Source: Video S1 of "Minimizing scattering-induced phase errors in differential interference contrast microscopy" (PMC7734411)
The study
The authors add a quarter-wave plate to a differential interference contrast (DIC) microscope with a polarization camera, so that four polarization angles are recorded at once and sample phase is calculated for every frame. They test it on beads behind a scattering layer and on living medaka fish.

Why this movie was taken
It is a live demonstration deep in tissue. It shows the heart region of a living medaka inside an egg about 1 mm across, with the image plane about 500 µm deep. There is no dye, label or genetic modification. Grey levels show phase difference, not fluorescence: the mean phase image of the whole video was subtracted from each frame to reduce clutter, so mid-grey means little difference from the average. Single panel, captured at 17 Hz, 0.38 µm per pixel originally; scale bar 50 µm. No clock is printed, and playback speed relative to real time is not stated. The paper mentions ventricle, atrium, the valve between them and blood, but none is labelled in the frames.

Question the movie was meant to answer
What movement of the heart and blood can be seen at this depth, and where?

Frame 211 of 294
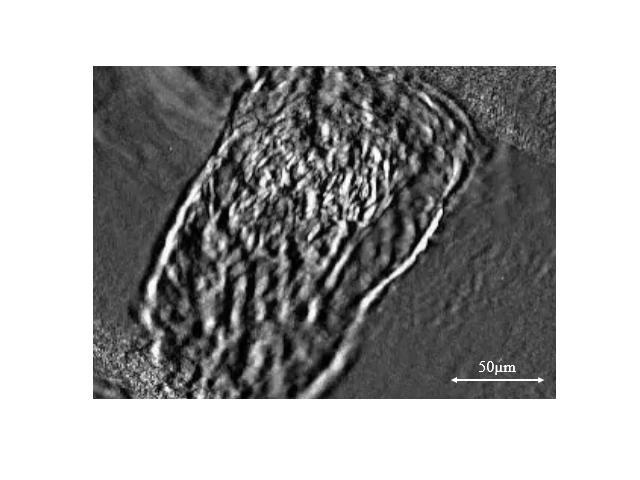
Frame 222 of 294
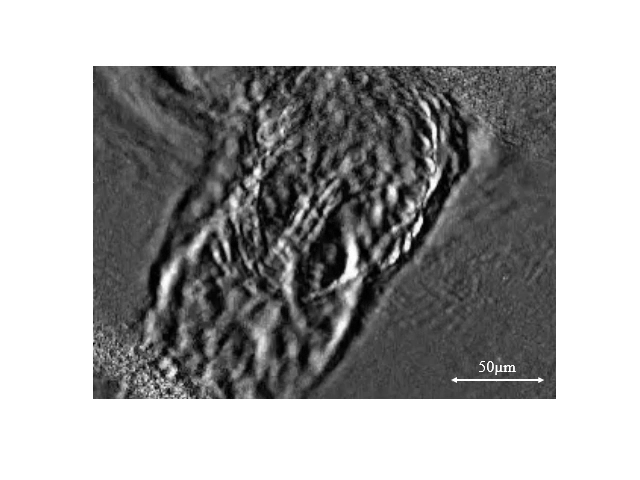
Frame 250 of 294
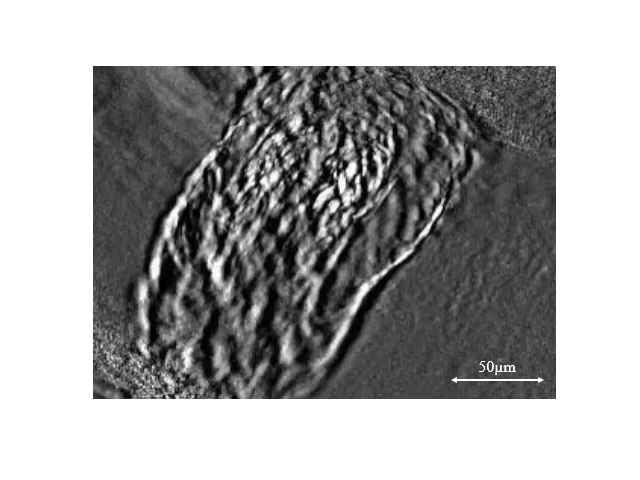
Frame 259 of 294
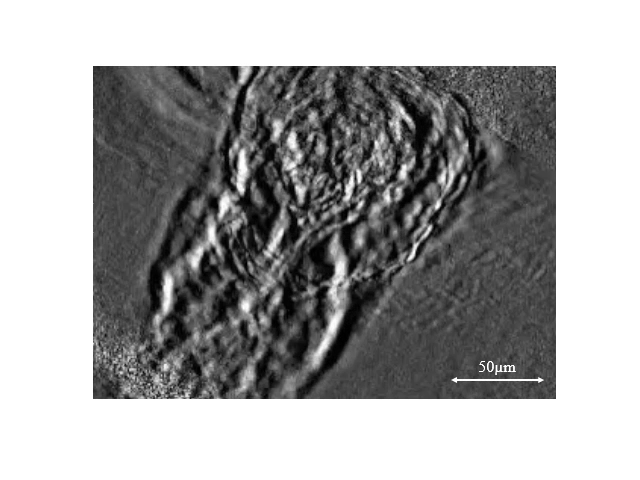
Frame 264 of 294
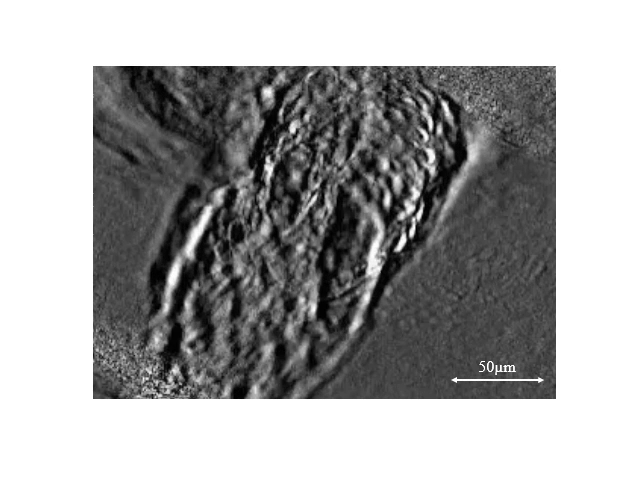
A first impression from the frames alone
A pale, grain-free structure cycles between a rounded pocket and a long straight band. Seen: at ventricular contraction a dark rounded pocket with a bright arch sits at the junction (222). It lengthens to an oval (226) and becomes a straight-edged pale band in rest (234). The same series recurs at 70-84, 113-126, 179-192 and 264-276. Almost no blood-like grains enter it. Inference: one soft structure may be squeezed and stretched each beat, such as a jelly-filled cushion that plugs the canal when rounded and flattens to open it. Overlap of the two chambers remains a strong alternative, because their outlines cross.

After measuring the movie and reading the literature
Blood-free rim beside a fish heart's junction
In one living medaka embryo, a smooth blood-free area beside the junction of the two heart chambers looks like a small dark pocket as the ventricle contracts and like a long band at rest, but at least part of that shape change comes from the two chambers overlapping in the view, and the movie cannot show whether it is a jelly plug.

What this movie cannot settle comes first: no label and no depth sections exist, and automatic tracking failed to follow the pocket into the band (15 of 15 tracks weak). Whether they are one body, and whether it is jelly, is untested.

What is seen is solid. In 7 of 8 cycles of one embryo, a smooth area beside the junction between atrium and ventricle is a small dark pocket under a bright arch as the ventricle contracts, then an oval, then a long band between two clean lines. Five of these cycles were inspected enlarged. The file holds 164 distinct images among 294, so repeats were removed.

The lack of blood grains holds at rest. Band texture persists between consecutive images (0.83-0.94 in three patches), while blood scrambles (0.44-0.57 in four); the outer wall gives 0.95. Streaks drift smoothly with the edges. Against this, mid-band texture fades to 0.33 over four images, no better than blood.

A soft body of constant area should thin as it lengthens. In hand tracings the short axis stays at 27-37 µm while length roughly doubles. Visible area rose in both beats traced, but after the crossing line faded the rise was 42% in one and only 17% in the other. That speaks weakly against one squeezed body, and one plane cannot measure volume.

The thin line matters. It is the lower edge of the ventricle, and in 12 of 12 frames from five beats it continues inside the atrial outline at nearly the same place. It supplies the pocket's rounded floor, with similar dark texture beneath. A contrast check could not separate these frames from resting ones, so the crossing rests on position and the eye. In one enlarged beat the band runs into the rim of the filled ventricle. Two walls overlapping in depth explain this readily. Part of the darkness is probably a processing ghost: places where a bright line usually rests are about 25 grey levels darker when it is absent.

The authors' figure agrees. It outlines overlapping chambers and marks a valve strip as the pocket's inner edge, leaving pocket and band unlabelled. The text reports valve movement but, where read, not this cycle.

Jelly filling the contracting embryonic heart, and cushions serving as valves in early medaka, are already described. The overlapping margin is favoured at about 55%, a cushion at about 30%. The movement is genuine, its meaning undecided, and the idea behind it familiar.

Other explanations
1. One jelly-filled cushion or jelly-thickened wall deformed each beat (about 30%, inferred). For: grain-free at rest, coherent, bounded by two lines, beside the labelled valve, and rounded during ventricular contraction, when a plug is needed. Against: the short axis does not shrink on elongation, and visible area rises in 2 of 2 beats traced (42% and 17% after the crossing line fades). The 17% may be tracing error and out-of-plane movement could explain the rest, so this is weak evidence and the rival is not excluded.
2. Blood-free fluid, such as pericardial fluid in the groove between chambers, or lumen without cells in focus (about 12%). For: low contrast; mid-band texture is lost over four images (0.33). Against: streaks move with the walls.
3. Pure mean-subtraction artefact (about 3%). For: ghost of about 25 grey levels and a nearly fixed dark stripe over 222-227. Against: the bright arch and outlines move smoothly and repeatedly.
4. Noise, drift or spliced frames: rejected for the finding, as 7 of 8 cycles show it and the static background holds still.

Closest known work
Nearest: PMC6463132 (passages opened), review of cardiac jelly; it fills and occludes the lumen at end-systole and is thickest then. Same idea; differs in being mainly chick ventricular tube, and our structure does not thin as it elongates.
PMC3936829 (passages opened): states that the endocardial cushion plays a role as a valve in early zebrafish and medaka. Same organism and role; no pocket-to-band cycle in the passages read.
PMC11346936 (passages opened): blood velocimetry in medaka hearts 3-14 dpf, with valveless narrow cushion regions and retrograde flow. Measures flow, pressure and wall strain, not cushion shape in the passages read.
PMC8752364 (passages opened): zebrafish atrial jelly thicker on one side throughout the cardiac cycle at 26 hpf. Supports a one-sided jelly rim; differs in species and labels.
PMC13025464 (passages opened): zebrafish cushion swellings are much less prominent than in mouse or chick, mildly against a large cushion.
PMC11778784 and PMC11266798 (openings only): regional jelly changes over development.
Left as new: only a label-free description of this beat-by-beat outline in one medaka embryo.

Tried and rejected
Automatic patch tracking from band to pocket: lowest matches 0.32-0.61 in 15 of 15 tracks, so it does not prove identity. Correlation of resting and pocket images as a ghost test: negative everywhere (-0.34 to -0.66), as mean subtraction forces, so only the line-versus-neighbour offset was used. Ridge-contrast null: resting frames gave as much contrast, so not used as evidence; in a check the plotted trace is drawn 8 px too low and a check replaced it. Area as a test of a constant body: 42% against 17% growth, hand-traced, inconclusive. Beat irregularity: not pursued, since the file may contain skipped frames. Fish mosaics as controls: resolution too low.

